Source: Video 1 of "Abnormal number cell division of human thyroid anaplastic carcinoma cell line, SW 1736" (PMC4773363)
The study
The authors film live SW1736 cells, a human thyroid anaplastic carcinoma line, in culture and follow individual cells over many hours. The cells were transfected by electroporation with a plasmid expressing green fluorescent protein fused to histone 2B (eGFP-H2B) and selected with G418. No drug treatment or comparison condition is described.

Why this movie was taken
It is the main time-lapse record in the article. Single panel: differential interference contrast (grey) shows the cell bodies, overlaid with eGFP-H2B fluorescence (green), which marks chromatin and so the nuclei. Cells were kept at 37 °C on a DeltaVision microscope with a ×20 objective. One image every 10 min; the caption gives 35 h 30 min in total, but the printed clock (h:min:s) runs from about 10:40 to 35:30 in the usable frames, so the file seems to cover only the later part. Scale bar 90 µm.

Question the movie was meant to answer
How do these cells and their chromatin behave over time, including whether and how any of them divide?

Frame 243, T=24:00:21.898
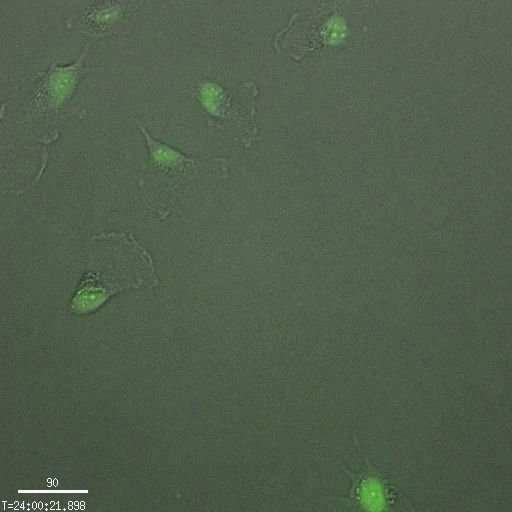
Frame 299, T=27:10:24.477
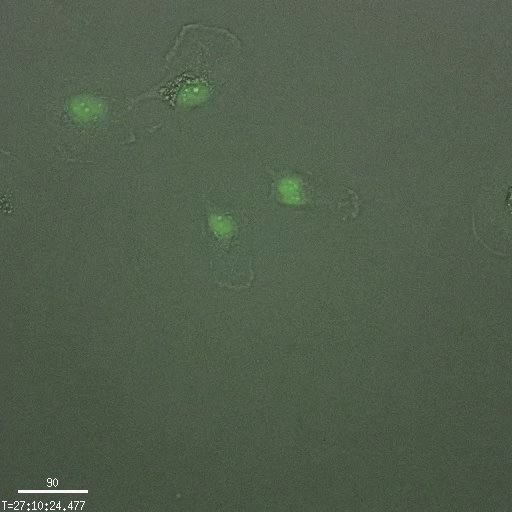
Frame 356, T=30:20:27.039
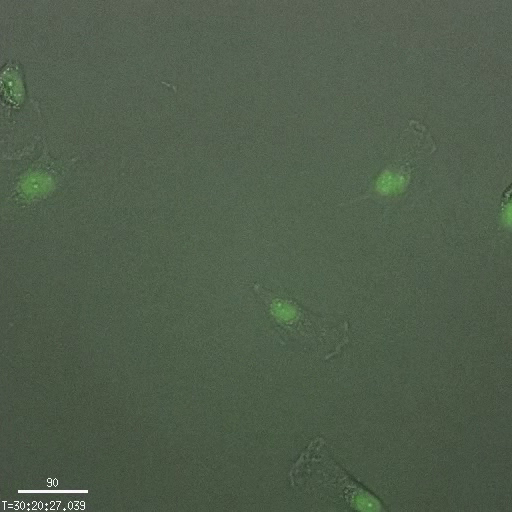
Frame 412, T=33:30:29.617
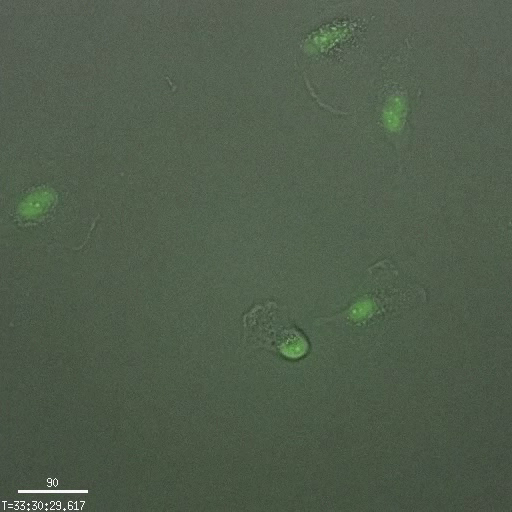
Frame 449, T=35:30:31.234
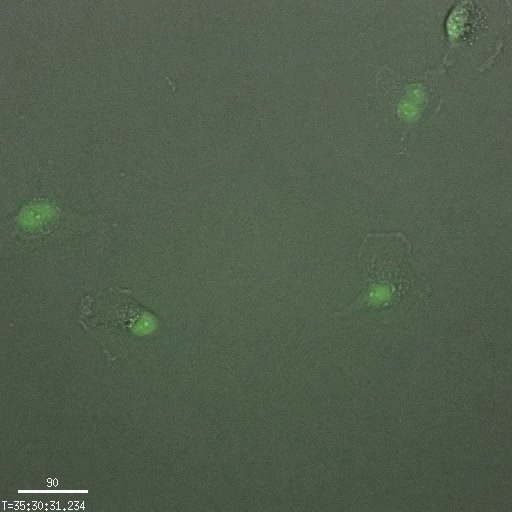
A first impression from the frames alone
Sister nuclei differ in size and H2B signal. Seen: at 23:20-24:00 total H2B signal is similar in the left and right nuclei, about two-thirds as much in the lower one and about one-third in the upper one. The left nucleus stays the larger one compared with the lower daughter to the end. Known: multipolar anaphase distributes chromosomes unevenly. Inference: at least two daughters may carry markedly smaller chromosome sets, yet the lower one crawls for about 14 h. The overlay is uncalibrated, and focus or flattening could contribute.

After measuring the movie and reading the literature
Four sister nuclei carry unequal histone signal
In the one filmed division of a thyroid cancer cell into four, the four daughter nuclei carried unequal amounts of labelled histone, and one that held only about half to two-thirds of the largest sister's signal kept crawling for the 12 hours it was tracked.

First, what could not be tested: there is no DNA stain, no raw stack, no normal sister pair and no second multipolar division. Everything below concerns one division and four daughters, measured by histone signal in a display movie.

A large SW1736 cell rounds up, holds a cross-like chromatin figure for over an hour, and splits into four. The first reader said that the nuclei then differ. The main contrast holds: the lower nucleus carries less signal than the left in 75 of 75 time points, with ratio 0.58-0.66 raw and 0.49-0.55 after illumination correction, and a matching area ratio. Changing the display gamma from 0.6 to 2.2 leaves it at 0.63-0.68. Empty-aperture noise is about 300 units against a gap of about 6,000.

Two parts are weaker. Left and right look similar only in the raw early images (0.86-1.00); corrected, right is 0.73-0.83 of left, ending at 0.77. The upper nucleus reads 0.26-0.34 of left in 7 of 7 usable time points, but an unrelated cell moving to the upper left lost about 40% of its reading, and 20% even after correction. The upper nucleus read 13-15% of the total at frames 215-219 before falling to about 10%, and its half-max area is only 17% below lower's. Upper is probably the poorest daughter, but its share is not known.

Nor is total signal conserved well: 62-64k in the interphase mother, 72-76k in mitosis, 50k in the daughters. Ratios between similar interphase nuclei are safer than sums.

At frame 191 five bright masses appear under 15 of 15 settings, and at 189 under 12 of 15. Two neighbours at 191 add up to about the left daughter's signal. Uneven grouping of masses could thus cause the inequality, but the cells overlap afterwards and no spindle was imaged: that is inference.

The lower cell crawled about 500 µm in 12.3 tracked hours, so one low-signal daughter stayed motile. All tracked nuclei gained signal at first, so late ratios mix inheritance with synthesis.

The paper's text and both figures report four live daughters and one dinucleate cell, without measuring shares. The nearest known work made the same H2B-share measurement in many post-WGD HCT116 cells and found highly uneven multipolar shares; DNA shares of 16-34% in tetrapolar divisions were reported earlier. What remains is a real, ordinary single example in another cell line. DNA staining or FISH of tracked sisters would settle it.

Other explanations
1. Illumination or position. For: a control cell lost about 40% raw and 20% after correction on reaching the upper left, where the upper daughter was measured. It can explain part of upper's deficit, and left/right 'similar' does not survive correction. Against, for lower: left lies on the dimmer side, so correction widens the gap to 0.49-0.55. Under 5% for lower; 30-40% that it explains much of upper's deficit.
2. Focus, flattening, height. For upper: dim as well as small, last to flatten, 9.4k falling to 5.6k in about 40 min, half-max area near lower's, and the smallest mass at 191 held 16%, not 10% (at 189 one peak held less, but it belongs to a close pair). Wider apertures raise upper/left only to 0.25-0.38 and its edge is not blurrier (relative gradient 0.087-0.107 vs 0.062-0.070 for left). About 30% for much of upper, about 10% for lower.
3. Histone synthesis or cell-cycle difference. Left gained about 47%, lower about 32%, right rose then fell, so late ratios mix inheritance and synthesis. The gap is already there at 213-228. About 10%.
4. Display gamma: lower/left 0.63-0.68 across gamma 0.6-2.2. Under 3%.
5. Noise, masks or swaps: under 2%.

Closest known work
Nearest: PMC13267767 (opened). Post-WGD HCT116 H2B-mCherry lineages; it uses the same measure (each daughter's share of summed nuclear H2B), finds near-equal shares in bipolar and highly uneven shares in multipolar segregation, fusion into multinuclear daughters, and lower shares in daughters that die. Differs: induced WGD, another line, many lineages, 2-h interval.
PMC2289843 (opened): DNA per daughter 16-34% in tetrapolar and 18-46% in tripolar ana-telophases, near-random allotment, and one division in two steps giving four nuclei. Differs: 3D DAPI for DNA content in fixed cells; survival left open.
PMC13325660 (opened): viable spontaneous tripolar mitosis, chaotic copy number in about half of the cells, surviving clones.
PMC6721694 (opened): heat-induced multipolar divisions said to usually give aneuploid daughters.
Left as new: only that the source paper's own SW1736 example shows this inequality, with a numeric ratio and about 12 h of tracked crawling in one low-signal daughter.

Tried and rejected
Tested and unable to remove the left > lower gap: saturation, empty-aperture noise, wider apertures, half-max area, illumination correction, display gamma, held video frames.
Came out against parts of the finding: illumination correction (left/right equality), control cell crossing the upper left and the 215-228 fall (upper's exact share), summed signal from mitosis to daughters (strict linearity).
Failed: assigning anaphase masses to final nuclei (overlap, frames 194-209). Not possible: following the upper daughter beyond about frame 245-260 (leaves the top edge). My earlier statement that the display is roughly linear is withdrawn as too strong.

